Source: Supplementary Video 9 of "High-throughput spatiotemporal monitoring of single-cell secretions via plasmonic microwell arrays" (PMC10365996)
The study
The authors place single cells in microwells on a gold film pierced with nanoholes and coated with receptors. Binding of secreted molecules changes the light transmitted through the film, so a camera can follow secretion and cell shape together, without labels.

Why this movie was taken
It belongs to the part on antibody (IgG) secretion around cell division. One clonal mouse hybridoma cell (anti-CD45.1) sits in an open round PDMS well, 200 µm across in the standard design; for IgG detection the gold is coated with protein A/G. This is the greyscale optical view in transmitted light from a near-infrared LED, with no fluorescent marker; the secretion map is a separate movie. The yellow line is the cell boundary found by a machine-learning algorithm. Single panel, clock from 0 to 210 min, 22 frames, so about 10 min apart. No scale bar.

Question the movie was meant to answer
How do the shape, size and position of this single cell behave over the recording, as the optical record to set beside its secretion map?

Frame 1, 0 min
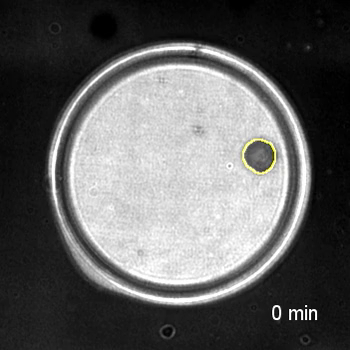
A hybridoma is a fusion of an antibody-making B cell with a myeloma cell, so it combines an endless capacity to divide with a plasma-cell-like secretory pathway. It assembles IgG, here anti-CD45.1, in an extensive endoplasmic reticulum, passes it through the Golgi and can release it by exocytosis, though not every cell does so at every moment: the companion map of this recording is titled as that of a non-secreting mother cell. In this assay, IgG that diffuses away is caught by protein A/G on the gold floor. The study asks how that output relates to growth and division; this movie supplies only the body of the cell, with no direct readout of IgG.

At the start, the well holds one intact cell, close to the side wall. It is nearly circular, with no lamellipodium, elongated axis or cleavage furrow, as expected for a weakly adherent lymphoid cell whose cortical tension keeps it round. It stands out because it blocks or scatters near-infrared light, and its paler centre is probably light focused through the rounded body rather than a resolved nucleus. The outline spans roughly a seventh of the well floor, perhaps 25–30 µm if the well has the standard width. It is about 8% and 20% wider than the outlines of two other hybridoma cells in the same assay, which would suit a mother cell well advanced in growth, although defocus could widen its shadow. Roundness alone cannot distinguish interphase from mitosis here.

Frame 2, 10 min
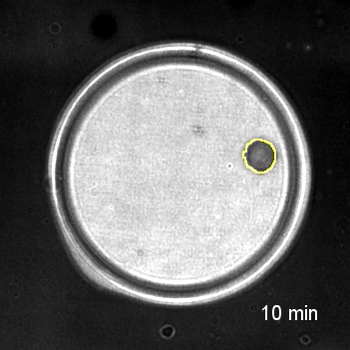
The hybridoma cell holds its shape and place over these ten minutes: it stays round, intact and beside the same stretch of wall, with no elongation or furrow. A lymphoid cell can crawl several micrometres or more in this time when it is polarised and has traction, so this one is probably resting on the protein A/G floor without a leading edge. The boundary now has a small notch on the side facing the well centre, but the cell body beneath looks much the same. This could be a slight ruffle or bleb of the cortex, though a shift in the algorithm's edge call is at least as likely. Growth over ten minutes would be too small to detect here, and a steady outline says nothing about whether IgG release is steady too.

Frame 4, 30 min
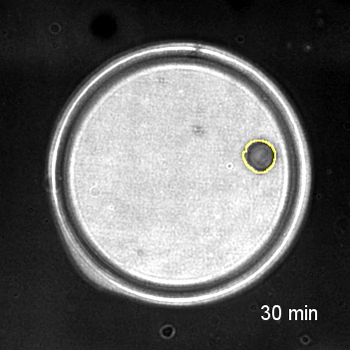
The hybridoma cell is still resting by 30 min, a single round body beside the same stretch of wall with no elongation or furrow, but its outline has become slightly more compact. The detected width has fallen steadily by about 3% since the start, while the centre has grown paler and the dark rim crisper. The cell may be settling into a taller, rounder shape that focuses light better, or losing a little volume. A slow change of focus could do the same, so no shrinkage can be claimed.

The absence of a furrow narrows its cell-cycle state a little. In cultured mammalian cells a furrow usually appears within about ten minutes of anaphase onset, and metaphase often lasts only some tens of minutes, so this cell was not already in anaphase when recording began. Interphase is the simplest reading, although early or delayed mitosis would look the same without a DNA marker.

The small notch stays on the flank facing the well centre, changing slightly in shape. Its persistence makes a one-off error in the edge call less likely, and it also argues against a single bleb, which typically retracts within a minute or two. A small lasting surface fold or attached fragment is possible, as is a diffraction fringe that repeatedly misleads the algorithm.

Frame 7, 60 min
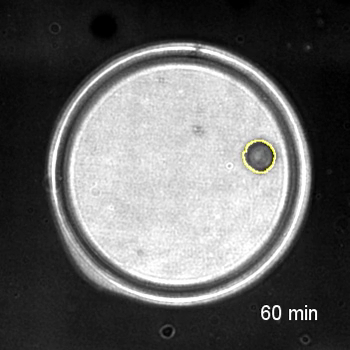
The hybridoma cell is still one round body beside the same wall at 60 min, with no furrow, elongation or net movement. A full hour without a furrow makes an ordinary mitosis already under way at the start less likely, and so favours interphase, though a mitotic arrest would also stay round.

The outline is now about 4% narrower than at the start, with nearly all of the loss before 40 min and little change since, and the centre is paler. If the cell had contracted equally in all directions, that would be a volume loss of about 11%. A flatter cell rounding up would narrow with no loss, and a fixed particle on the nearby floor also changes contrast over this hour, so focus drift probably contributes. Growth would run the other way: hybridomas in culture commonly double in about 15–24 h, so an hour would add roughly 3–5% to the volume but only 1–1.5% to the diameter, easily masked here. The cell shows no marked swelling, collapse or fragmentation, so there is no sign of overt death, but stillness alone cannot prove that it is alive.

The flank notch changes from frame to frame without progressing, which favours a variable edge call over a developing cortical structure.

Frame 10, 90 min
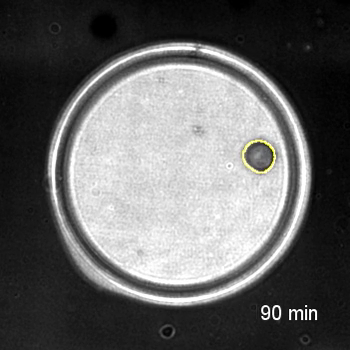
The hybridoma cell stays in the same resting state from 60 to 90 min: one round body beside the same wall, with no furrow, elongation or net movement. Its outline and interior contrast also hold over this half hour, apart from a momentary narrowing of the edge call at 80 min, so the earlier compaction has stopped and there is no sign of gross swelling or collapse. Ninety minutes of stillness fits a non-polarised interphase cell with little traction, though it does not exclude mitotic arrest.

The notch on the flank facing the well centre is present at 80 min but has gone by 90 min, while the cell body beneath looks unchanged. That further favours a fluctuating edge call over a lasting surface fold or attached fragment.

Because the cell stays put, any IgG it released would spread from a nearly fixed source and build up around it on the floor. The companion map shows no such halo up to this time, only a faint, flickering spot near the wall that does not ring the cell, so the cell is feeding the floor with no clearly detectable IgG.

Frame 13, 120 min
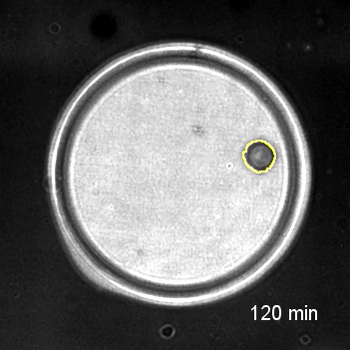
The hybridoma cell remains in its resting state at 120 min, still one round body beside the same wall, with no furrow, elongation or net movement. In most cultured mammalian lines, mitosis from rounding to cleavage takes about an hour or less. Two hours as an undivided sphere therefore strengthens the case for interphase, leaving a prolonged arrest as the main alternative.

If the cell is growing at a usual hybridoma rate, two hours should add roughly 6–10% to its volume but only 2–3% to its diameter. That is under a micrometre and smaller than the early narrowing of the outline, so slow growth could still be hidden.

The notch facing the well centre has returned by 110 min and persists at 120 min, without deepening into a furrow. A second small dent comes and goes on the lower flank, toward the wall, at 100 and 120 min. Return to the same flanks suggests fixed local causes, probably weak-contrast edges or fringes that the algorithm reads inconsistently; small surface irregularities are not excluded.

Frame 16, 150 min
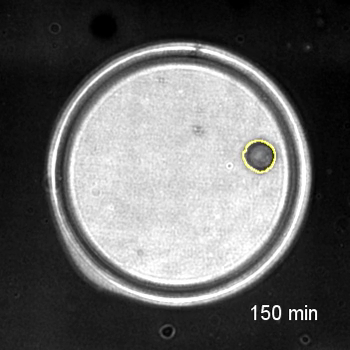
The hybridoma cell is still a quiet, round, single body at 150 min, with no net movement, elongation or furrow since 120 min. The notch facing the well centre varies but does not deepen, so it adds no evidence of division.

The cell's fixed position suggests that it is held to the floor. A free sphere of this size, even slowed by the nearby surface, should drift by several micrometres in half an hour from thermal motion alone, yet this one shifts by less than 1 µm. My earlier emphasis on weak traction therefore needs refining: the cell is probably anchored but not polarised to crawl. Non-specific adhesion could hold it, or protein A/G might bind IgG displayed on its membrane; IgG-secreting hybridomas do carry surface IgG (PMC4552657), but the movie cannot tell these apart.

The lack of division so far is unsurprising. With a 15–24 h cycle, a cell picked at random from a growing culture would have only about an 8–12% chance of dividing in 150 min. Even a mother cell already close to division could wait this long: one hybridoma of another line, followed with cell-cycle reporters, spent about 3 h in G2/M (PMC12021086).

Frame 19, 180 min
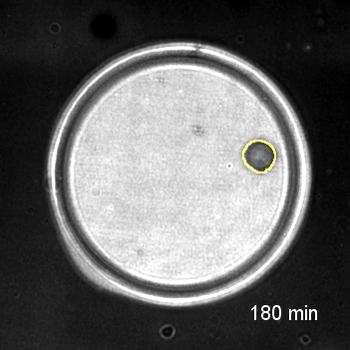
The hybridoma cell stays in the same resting state to 180 min, as one round, undivided body with no net movement or elongation. The notch facing the well centre is no longer evident by 170 min and is still absent at 180 min, when a small dent interrupts the outline on the lower, wall-side flank, where one also showed at 100 and 120 min. The cell body beneath both looks unchanged, so jitter in the edge call at weak-contrast places remains the better explanation.

At the usual hybridoma growth rate, three hours should add about 9–15% to the volume but only 3–5% to the diameter, roughly 1 µm here. The outline instead is still about 4% narrower than at the start and has been nearly flat since 40 min, but uncertainty in focus means that slow growth and a growth pause cannot be told apart. Three hours without cleaving or fragmenting still fits interphase best. The companion map also stays close to baseline at this time, so a cell quiet in shape is releasing no clearly detectable IgG.

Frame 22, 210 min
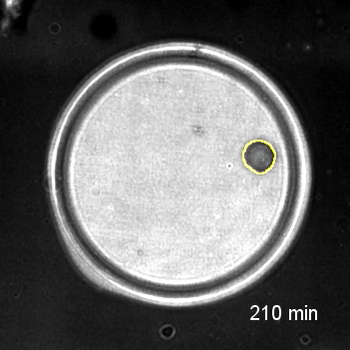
The hybridoma cell ends the recording as one round, intact body beside the same wall, with no furrow, elongation or net movement at 210 min. The dent seen at 180 min has softened by 190 min and gone by 200 min, so it was probably edge-call jitter too.

In the last 20 min the outline widens again by a little over 1% and the pale centre dims. Suspended lymphoblasts swell by 10–20% in volume on entering mitosis (PMC9090323), or about 3–6% in diameter, but this change is smaller and could equally be focus, so it is not evidence of mitosis. Over the whole 3.5 h, a 15–24 h cycle would add about 11–18% to the volume and 3–6% to the diameter. The outline instead ends about 2% narrower than it began, so growth may be slow, paused or hidden.

The movie therefore gives a stable record of a single, probably anchored and undivided mother cell. Its companion map stays near baseline throughout, so steady shape here goes with little or no detectable secretion. The next recording of this same well opens with two touching bodies, so the cell evidently divided after this record ended, which also shows that it was alive.

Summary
A hybridoma cell makes IgG in its endoplasmic reticulum and can release it by exocytosis through the Golgi pathway. In this assay, protein A/G on the gold floor captures the antibody. This movie shows only the body of the cell, as contrast in near-infrared light; its companion map identifies it as a non-secreting mother cell.

From 0 to 210 min the cell stays a single, intact, nearly round body beside the same stretch of wall. Cortical tension probably keeps it round, and the lack of any leading edge or elongation indicates that it is not polarised to crawl. No furrow appears. Interphase, probably late, is the best reading, because the next recording of the same well opens with two touching bodies.

The outline narrows by about 4% in the first 40 min while the centre becomes paler, then stays nearly flat and widens by a little over 1% in the last 20 min. Slight rounding or volume loss is possible, but focus drift probably contributes. A small notch facing the well centre (seen at 30 and 150 min, absent at 90 and 210 min) and a dent on the lower, wall-side flank (100, 120 and 180 min) come and go, probably as jitter in the detected edge.

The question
The cell keeps its round shape and its position, within about 1 µm, over 210 min. The frames at 0, 30, 90, 150 and 210 min all show one round cell, roughly 30 µm across if the well has the standard width, at the same place. The movie answers clearly for shape and position: there is no division, elongation or migration. It answers only partly for size, because the outline drifts by a few per cent, as much as 3.5 h of growth would add, and does not measure cell height. Beside the secretion map, it is the record of an undivided mother whose floor shows only a faint, flickering spot away from the cell and no accumulating halo. The same well later gains a strong halo around the daughters, so the lack of one here is unlikely to be a dead sensor or a permanently lost pathway.

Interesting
The mother releases no clearly detectable IgG, yet her daughters do. Secretion may be turned down before mitosis and resume afterwards: in another hybridoma, release fell at the end of G2/M and rose in G1 (PMC12021086). However, G2/M cells in that study still secreted, so cell-cycle phase alone may not explain 3.5 h of silence (moderate confidence in a reversible pause, low in its cause). A cell-cycle reporter with continuous mapping through division would test this.

The cell stays put although a free sphere of this size should drift several micrometres by thermal motion. The larger body in the next recording lies within about 1 µm of the mother's place, so one daughter probably kept the anchorage. It could be non-specific, or protein A/G binding IgG on the membrane (moderately sure of anchoring, unsure of the cause). Gentle flow on floors with and without protein A/G, or with its sites pre-blocked by IgG, would test this.

The cell is wider than two other hybridomas in this assay, as expected for a mother late in her cycle, though defocus could exaggerate it. The two later bodies, treated as spheres, together hold about 95% of the mother's outlined volume, which fits simple partition at division (low confidence, because focus differs). Quantitative phase imaging with a live DNA stain would give true growth and show when mitosis begins.

